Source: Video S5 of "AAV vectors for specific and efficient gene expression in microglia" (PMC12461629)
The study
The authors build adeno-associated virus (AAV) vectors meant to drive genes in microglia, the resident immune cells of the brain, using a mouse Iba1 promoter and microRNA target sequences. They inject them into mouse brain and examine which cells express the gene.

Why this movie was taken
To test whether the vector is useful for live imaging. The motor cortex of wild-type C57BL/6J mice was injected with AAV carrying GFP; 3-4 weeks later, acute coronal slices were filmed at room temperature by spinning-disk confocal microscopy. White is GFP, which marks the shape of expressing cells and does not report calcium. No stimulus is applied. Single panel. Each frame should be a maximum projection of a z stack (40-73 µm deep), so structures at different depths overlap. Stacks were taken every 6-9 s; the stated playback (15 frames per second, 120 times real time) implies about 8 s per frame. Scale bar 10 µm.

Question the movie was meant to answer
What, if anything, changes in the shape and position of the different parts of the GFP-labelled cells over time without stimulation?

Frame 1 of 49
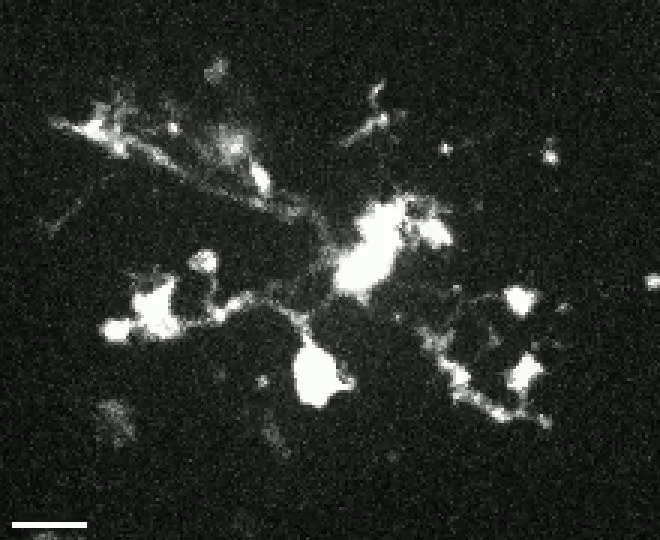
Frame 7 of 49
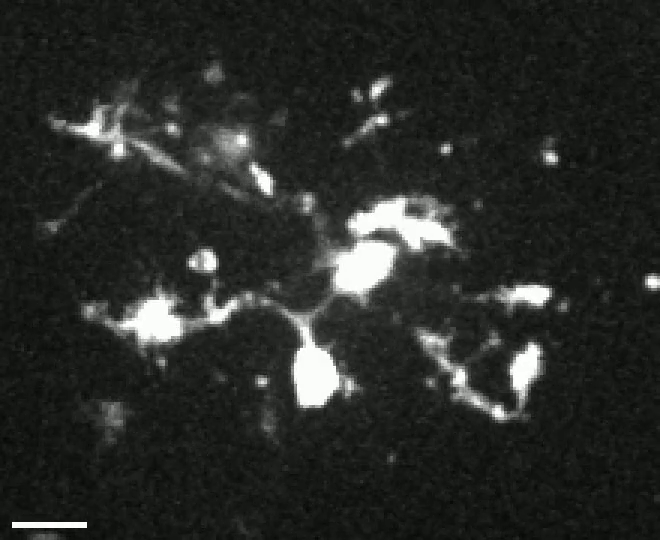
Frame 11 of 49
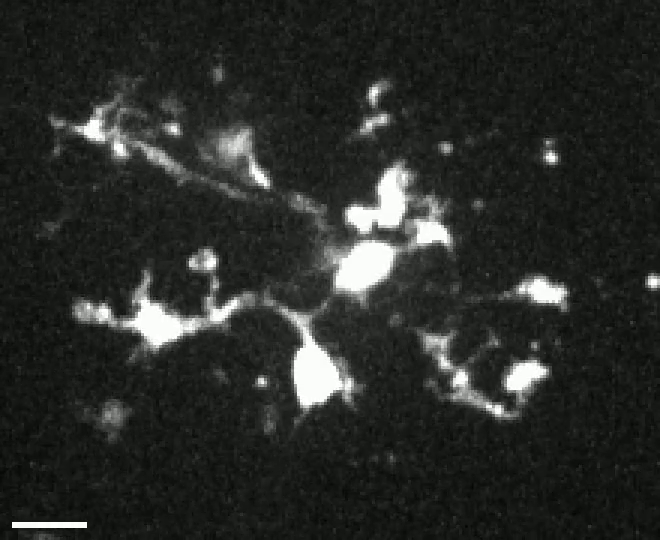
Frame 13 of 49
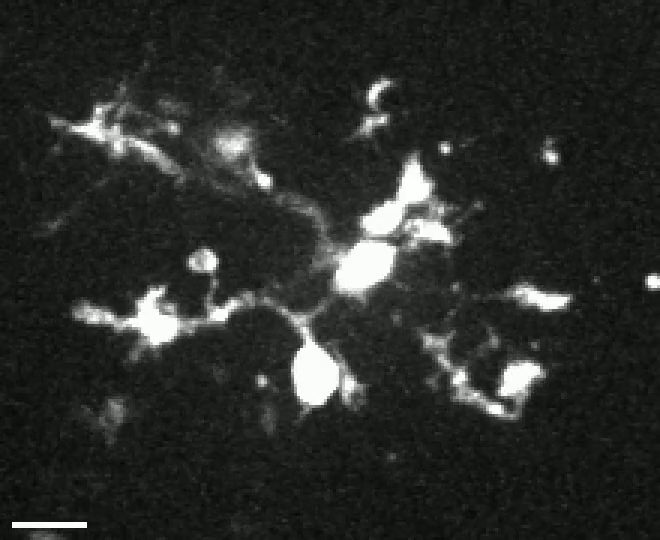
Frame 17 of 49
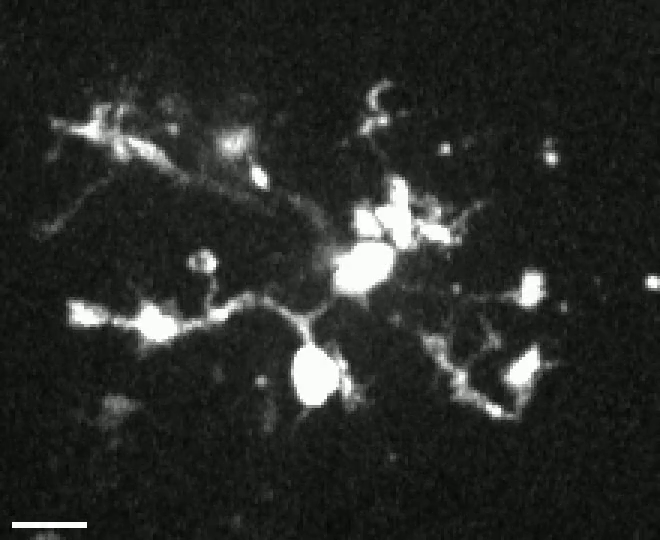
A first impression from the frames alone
The ruffle keeps re-forming a ring around one fixed dark spot, as if wrapping a stationary unlabelled object. Seen: a roundish dark gap about 2-3 µm wide, edged by dim GFP-filled membrane, recurs at nearly the same place in the ruffle's outer part (clear in frames 1-2, 24-25, 38, 40, 42, 47 and 49). Between these frames the bright lobes merge, fold and swing by several µm, and dim membrane or strands often stay at the site. The notes treated dark gaps as products of each fold. Inference: a freely folding sheet should make gaps at varying places, so a fixed gap suggests that the membrane repeatedly surrounds and releases a stationary GFP-negative structure, such as a dendrite, bouton, vessel edge or debris. The ruffle would then be handling a local target rather than sweeping at random. No uptake is visible. A permanent cup or loop of the cell itself is the main alternative.

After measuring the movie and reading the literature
Microglial ruffle contains a lasting fixed ring
In one microglial cell, a dark spot in the restless membrane stays in one place for the whole movie because it sits inside a dim ring of cell material that was never seen to open, while brighter folds pass across it in the flattened image; what the ring surrounds, if anything, was not tested.

Two tests that would decide the biology, separate z planes and a label for what lies in the gap, cannot be run on this movie. What follows concerns one ruffle of one cell in a flattened image.

The first reader saw a dark spot that keeps returning at one place in the ruffle, and suggested repeated wrapping and release of a stationary target. The fixed spot is real. It is found in 36 of 49 frames with a scatter of about half a micron or less, and widening the search does not change this. Tissue drift is negligible, and the bright membrane moves more than the spot does.

The re-forming is not supported. Wrapping and release needs a rim that opens. The rim was seen open in none of 49 frames. It stands out as a separate ridge on all three outer sides in 34 frames; in 14 others a bright lobe merges with part of it, and in one (frame 12) the top is weak. Arch brightness stays at least three times background throughout. Pixels elsewhere in the ruffle, matched for nearby bright structure and lobe coverage, almost never do so: 0.27% of 1,482. An earlier unmatched control gave a narrower margin. The same closed ring appears separately in the first, middle and last third of the movie. The spot vanishes when a lobe crosses its centre, as a maximum projection would show for a lobe at any depth.

The best account is a lasting dim ring in this cell, covered and uncovered by motile lobes. The 14 merged frames lower my confidence: a brief opening there would be hidden. Whether the ring is one loop or overlapping branches is untested, and so is its content. The gap is brighter than background, so it is not shown to be empty or to hold an object.

Of five other movies opened, one has a fixed window, but it is dim and lies between static branches; two motile ruffles in that movie hold no ring. I make no claim beyond this cell.

The source paper describes static cell bodies and moving processes. Its text, Methods, Figure S5 and Figure 6 do not report the ring. The nearest paper opened shows slice microglia making phagocytic cups that form and retract; the difference here is persistence. Static frames with motile extensions are familiar in microglia, so this is mainly a correction of the first reading, and its interest is low.

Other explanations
1. Repeated surrounding and release of a stationary object: about 0.08. For: fixed position, 7 dark episodes. Against: no open rim in any frame, and the gap disappears when a lobe crosses it rather than by a resolved rim contracting. Not fully excluded, because brief opening during the 14 merged frames would be hidden.

2. A lasting ring that encircles an unlabelled neurite or other body: about 0.25, compatible with the best explanation. For: it holds position for about 6.5 min at the implied 8 s per frame. Against: no label, and the gap floor is above background. Lobes crossing in projection exclude only an obstacle that fills the whole depth.

3. Stable branches at different depths overlapping as a ring: about 0.4, a version of the best explanation. Cannot be separated in projection.

4. Random gaps of a freely folding sheet: about 0.05. Against: two fixed hole sites and the matched-pixel test.

5. Artefact: about 0.03. No drift, no repeated frames; rim and gap are below saturation.

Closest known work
PMC7250868 (opened, passages read) is nearest: two-photon slices in which control microglia form about 3 phagocytic cups per 30 min that form and retract. Same: cup shapes in live slice microglia. Differs: those are transient; this ring was not seen to open. Left as new: one example of a ring lasting the whole movie within a ruffle.

PMC5964317 (opened, passages read): presynaptic fragments of about 250 nm taken up without cups, and processes of the same cell enwrapping each other. Differs: far smaller, no lasting ring.

PMC8128155 (opened, passages read): review of microglial contact with and wrapping of the axon initial segment. Differs: axon identified, no ruffle ring.

PMC12461629 (opened): static bodies, motile processes. Nine searches of titles and abstracts found no closer paper.

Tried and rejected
Drift. Search-window bias (wide window gives the same 36 frames). Random fold gaps. Rim opening (0 of 49 frames, 34 resolved, 14 partly merged, 1 with a weak top sector). One favourable stretch of the movie. The unmatched 80-site control left a narrow margin and was replaced by a matched one. A general ruffle feature (not found in two mmc5 ruffles). Mis-centred dot centroids in a check and mmc10 in a check were not used.

